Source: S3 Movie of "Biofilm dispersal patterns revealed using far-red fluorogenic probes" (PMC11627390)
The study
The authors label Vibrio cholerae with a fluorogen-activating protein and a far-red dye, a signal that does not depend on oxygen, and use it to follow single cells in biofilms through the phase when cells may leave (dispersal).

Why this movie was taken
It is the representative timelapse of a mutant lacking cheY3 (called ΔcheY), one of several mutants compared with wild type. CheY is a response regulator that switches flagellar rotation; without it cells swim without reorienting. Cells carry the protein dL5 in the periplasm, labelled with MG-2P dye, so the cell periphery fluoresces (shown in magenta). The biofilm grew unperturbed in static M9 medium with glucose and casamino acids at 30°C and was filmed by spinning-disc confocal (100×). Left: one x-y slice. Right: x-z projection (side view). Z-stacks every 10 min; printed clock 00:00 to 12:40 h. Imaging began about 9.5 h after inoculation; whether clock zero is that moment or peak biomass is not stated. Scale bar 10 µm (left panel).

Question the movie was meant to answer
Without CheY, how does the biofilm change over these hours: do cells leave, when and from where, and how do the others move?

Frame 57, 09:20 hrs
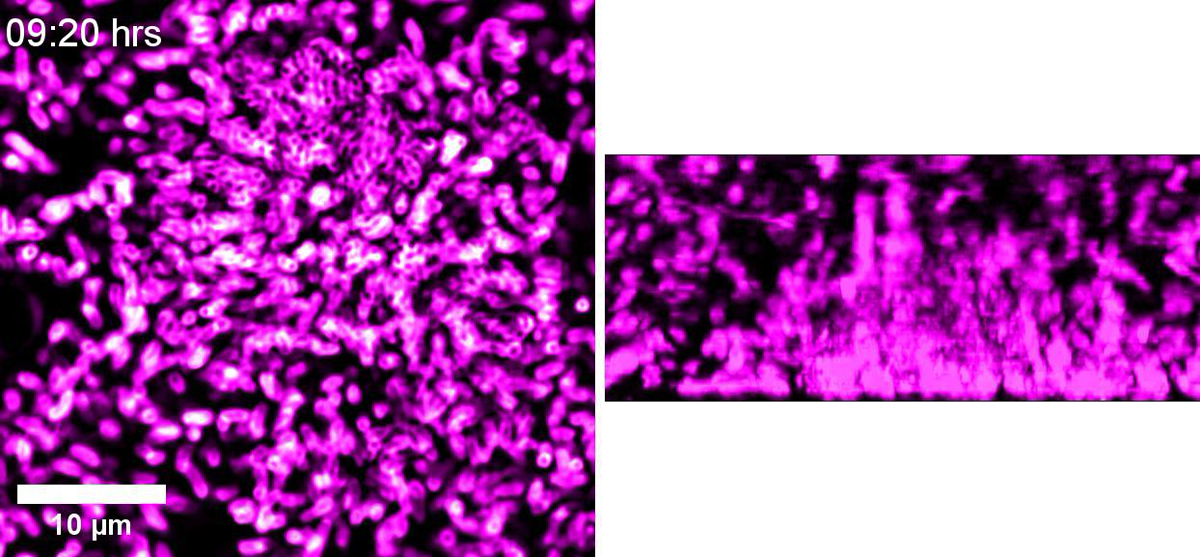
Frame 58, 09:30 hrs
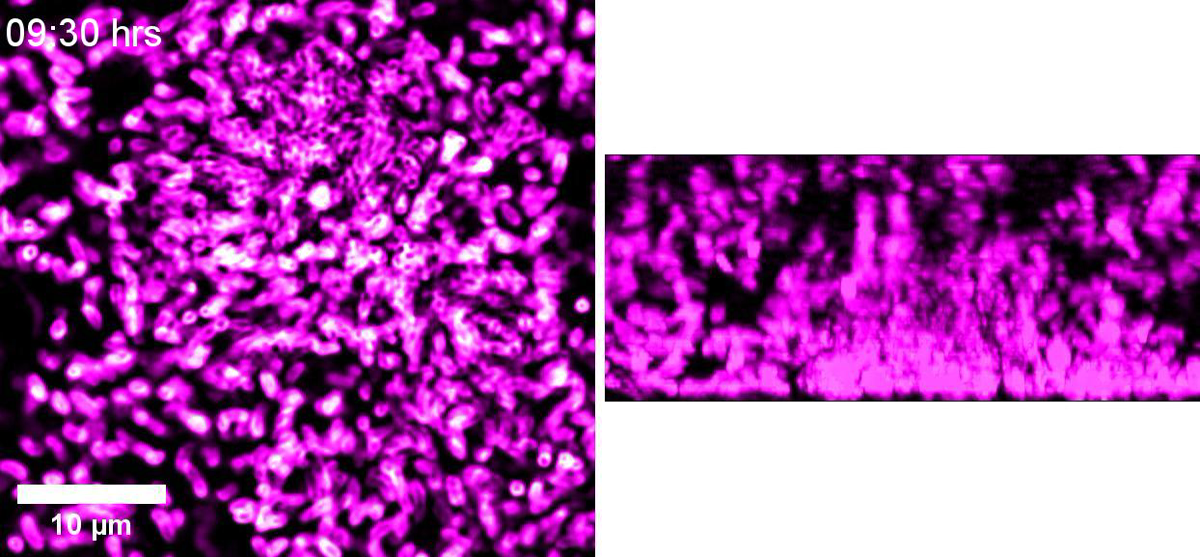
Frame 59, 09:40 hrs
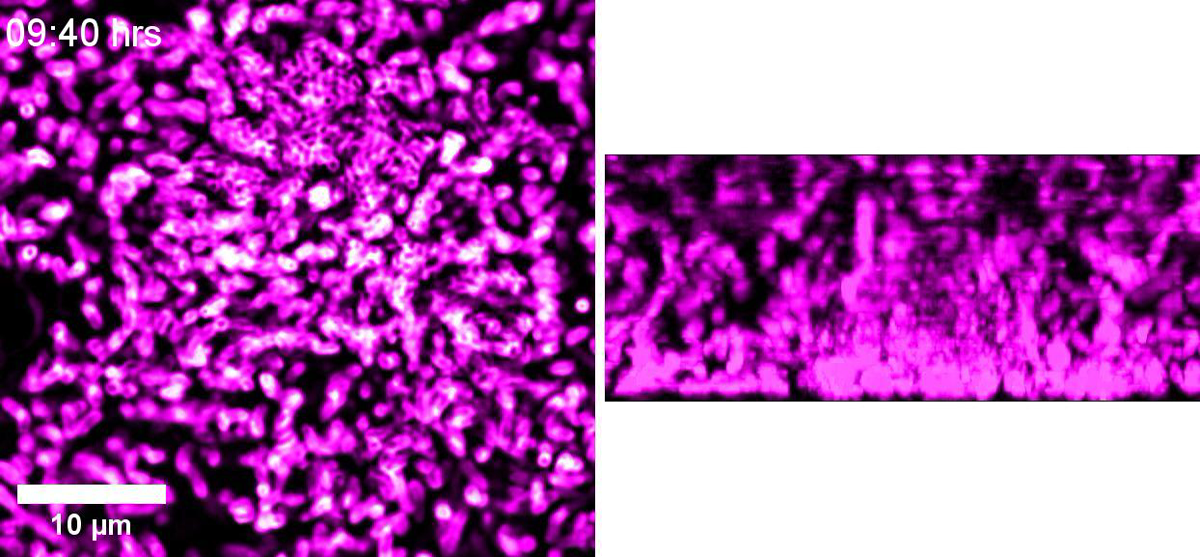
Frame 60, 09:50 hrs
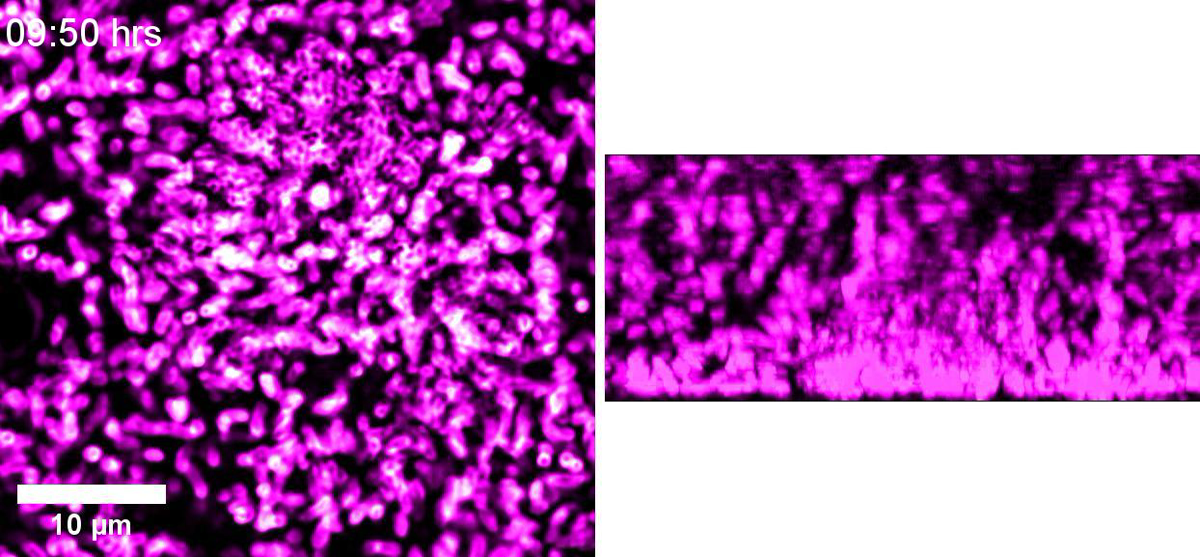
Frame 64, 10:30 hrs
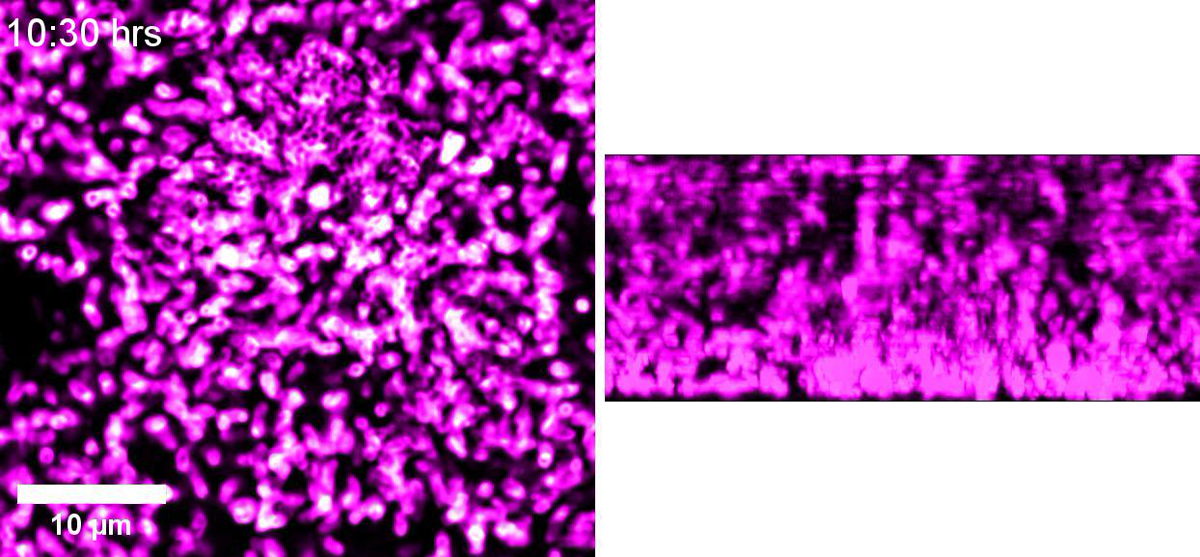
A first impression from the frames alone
A wedge beside the slope stays cell-poor for over three hours while free cells crowd around it. Seen: from 09:20 to 12:40 a dark wedge stays in the same place although surrounding free cells reshuffle between frames. Cells occupied much of this slope before dispersal. Inference: cells left but an unlabelled gel may have stayed, its mesh too tight for free cells to re-enter. If so, dispersal leaves a polymer 'ghost' that excludes newcomers, and cell loss is uncoupled from matrix loss. The side view must cover only a limited depth, because a full-depth projection through this crowd would hardly stay black, so the wedge's true 3D shape is unknown.

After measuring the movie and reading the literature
Half-emptied biofilms still keep free cells out
In two of four cholera biofilm movies that could be tested, parts of the space vacated by departing cells stayed empty for hours while free cells crowded the edge; leftover invisible slime may be keeping them out, but nothing in the movies shows the slime itself.

Two things must be said first. No test here can show what fills the empty space: there is no matrix stain, no beads and no raw stack. And the mutant expected to keep most polysaccharide, ΔrbmB, shows no empty rim, which counts against the simplest ghost-of-slime account.

When a Vibrio cholerae biofilm disperses, does the vacated space become open water? The first reader saw one dark wedge beside the ΔcheY dome that stayed empty while free cells crowded round it.

The wedge is real. Free cells light about 78% of pixels away from the colony and reshuffle every ten minutes; the wedge core is lit under 1% of the time, and none of 11,902 random placements came close. A thin, patchy rim runs on both flanks and in the horizontal slice. But the wedge reaches only 1.4 µm from a fixed cell, emptied just as the flood arrived, and exclusion on the right slope is leaky. In the side view, ΔcheY space vacated a little farther out is almost refilled. Alone, the wedge could be a crevice too tight for a rod-shaped cell.

One wild-type movie makes the stronger case. Of former colony space now 1-2 µm from a fixed cell, 72% in the slice and 48% in the side view is essentially never entered; in ΔcheY it is 25% and 3%, in ΔlapG none, in ΔrbmB 4% and none. The wild-type and mutant contrast holds at three thresholds. The zone extends up to 5.7 µm from fixed cells in its plane and has a sharp border. Packing by visible cells cannot easily explain that; filter haloes should appear in every strain; chemotactic avoidance is unlikely because ΔcheY has a rim. Leftover matrix is the best account of wild type, but dead cells or debris remain possible, and the outer part of the wild-type colony does refill. So 2 of 4 testable movies show exclusion, at one movie per strain: colony-to-colony variation could mimic a strain difference.

The source paper mentions entrapment in remaining matrix and masks free cells out; Figs 1-5 do not plot re-entry. Moreau et al. already show that polysaccharide repels uncoated cells and cite a 'skeleton' left by departing ones; two likely precursors could not be opened. What is left as new is the live view of free cells kept out of vacated wild-type space. Matrix staining and graded beads in replicate wild-type, ΔlapG and ΔrbmB biofilms would decide it.

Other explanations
1) Steric packing among fixed cells: about 45% for the ΔcheY wedge, about 15% for wild type. For: 1.33 µm pocket, 1.4 µm reach; ΔcheY side-view exclusion almost gone 1-2 µm away (never entered 3%); cells in neighbouring planes are unseen. Against, in wild type: reach 5.7 µm and 72% never entered at 1-2 µm in x-y. 2) Top-hat/denoise halo round bright cells, about 5%: filters are in Methods (their use in the movies is likely, not stated). Against: the same measure in ΔlapG and ΔrbmB gives 100-133% of far density at 0.5-1 µm at threshold 60. Some of that excess may be jitter of loosely fixed cells, which could hide a thin rim, but not at 2-4 µm. At threshold 120 in x-y those mutants fall to 0.78-0.79 at 0.5-1 µm, so a small halo or packing effect exists there. 3) Planktonic-cell mask in the movie, about 3%: would blank the outside, which is full of cells. 4) Dead, lysed or unlabelled cells, or debris, about 15%: untested with one label. 5) Chemotactic avoidance, under 5%. 6) Chance: excluded (0 of 11,902 placements). 7) Late inward pull opening the ΔcheY wedge between frames 55 and 58: possible; explains opening, not staying empty. 8) Biofilm-to-biofilm variation rather than strain: cannot be excluded, n=1 each.

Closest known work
Nearest opened: PMC11695861 (opened, passages). Same: V. cholerae VPS repels uncoated cells; dispersing cells are expelled from VPS-encased clusters; authors say cells can leave a 'skeleton', presumably intact or partly degraded VPS. Differs: high c-di-GMP background, ΔrbmA for dispersal, washing, stained matrix; no live exclusion of returning free cells from vacated wild-type space in the passages read. What is left as new: that live view, its extent, and the difference between strains. PMC7768729 (opened, passages): same mutants; escape through a porous, partly digested matrix; ΔrbmB keeps about 6x the WGA signal of ΔlapG; no re-entry test. PMC4511925 (Nadell 2015, matrix structure governs invasion resistance) and PMC5678073 (Singh 2017, V. cholerae dispersal): tried, not in the open collection; by title the first may anticipate exclusion of newcomers by intact biofilms, so novelty is capped. PMC5569112 (not opened, abstract): matrix osmotic pressure and cheater exclusion in growing colonies. PMC10746223 (not opened, abstract): Pseudomonas dispersion leaves central hollows; other species. PMC2654510 (not opened, abstract): Pseudomonas matrix imaging; other species.

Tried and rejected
Chance pocket. Filter halo as the whole cause. Loops as repeats. Wild-type pixel size of 0.222 µm in a check was wrong (scale bar missed); those wild-type distances and areas are discarded, 0.0847 µm used from a check on. Matched strain test crashed once, then run at three thresholds and three starting times. With wild-type space vacated latest (frames 37-42) the effect is weaker: x-y 0.74 at 1-2 µm, and 1.12-1.20 at 2-4 µm in both views. Dark patch at left of the ΔcheY slice (25 µm², 4.6 µm across) is never entered late, but was only 37-47% lit early and partly outside the main outline; weak evidence that inflates the ΔcheY x-y area of 53.9 µm². Small interior gaps in ΔrbmB x-y (16.6 µm² in total) do exist. Outline dating for ΔcheY was inconclusive (overlap 0.75 at frame 4, 0.76 at frame 54).

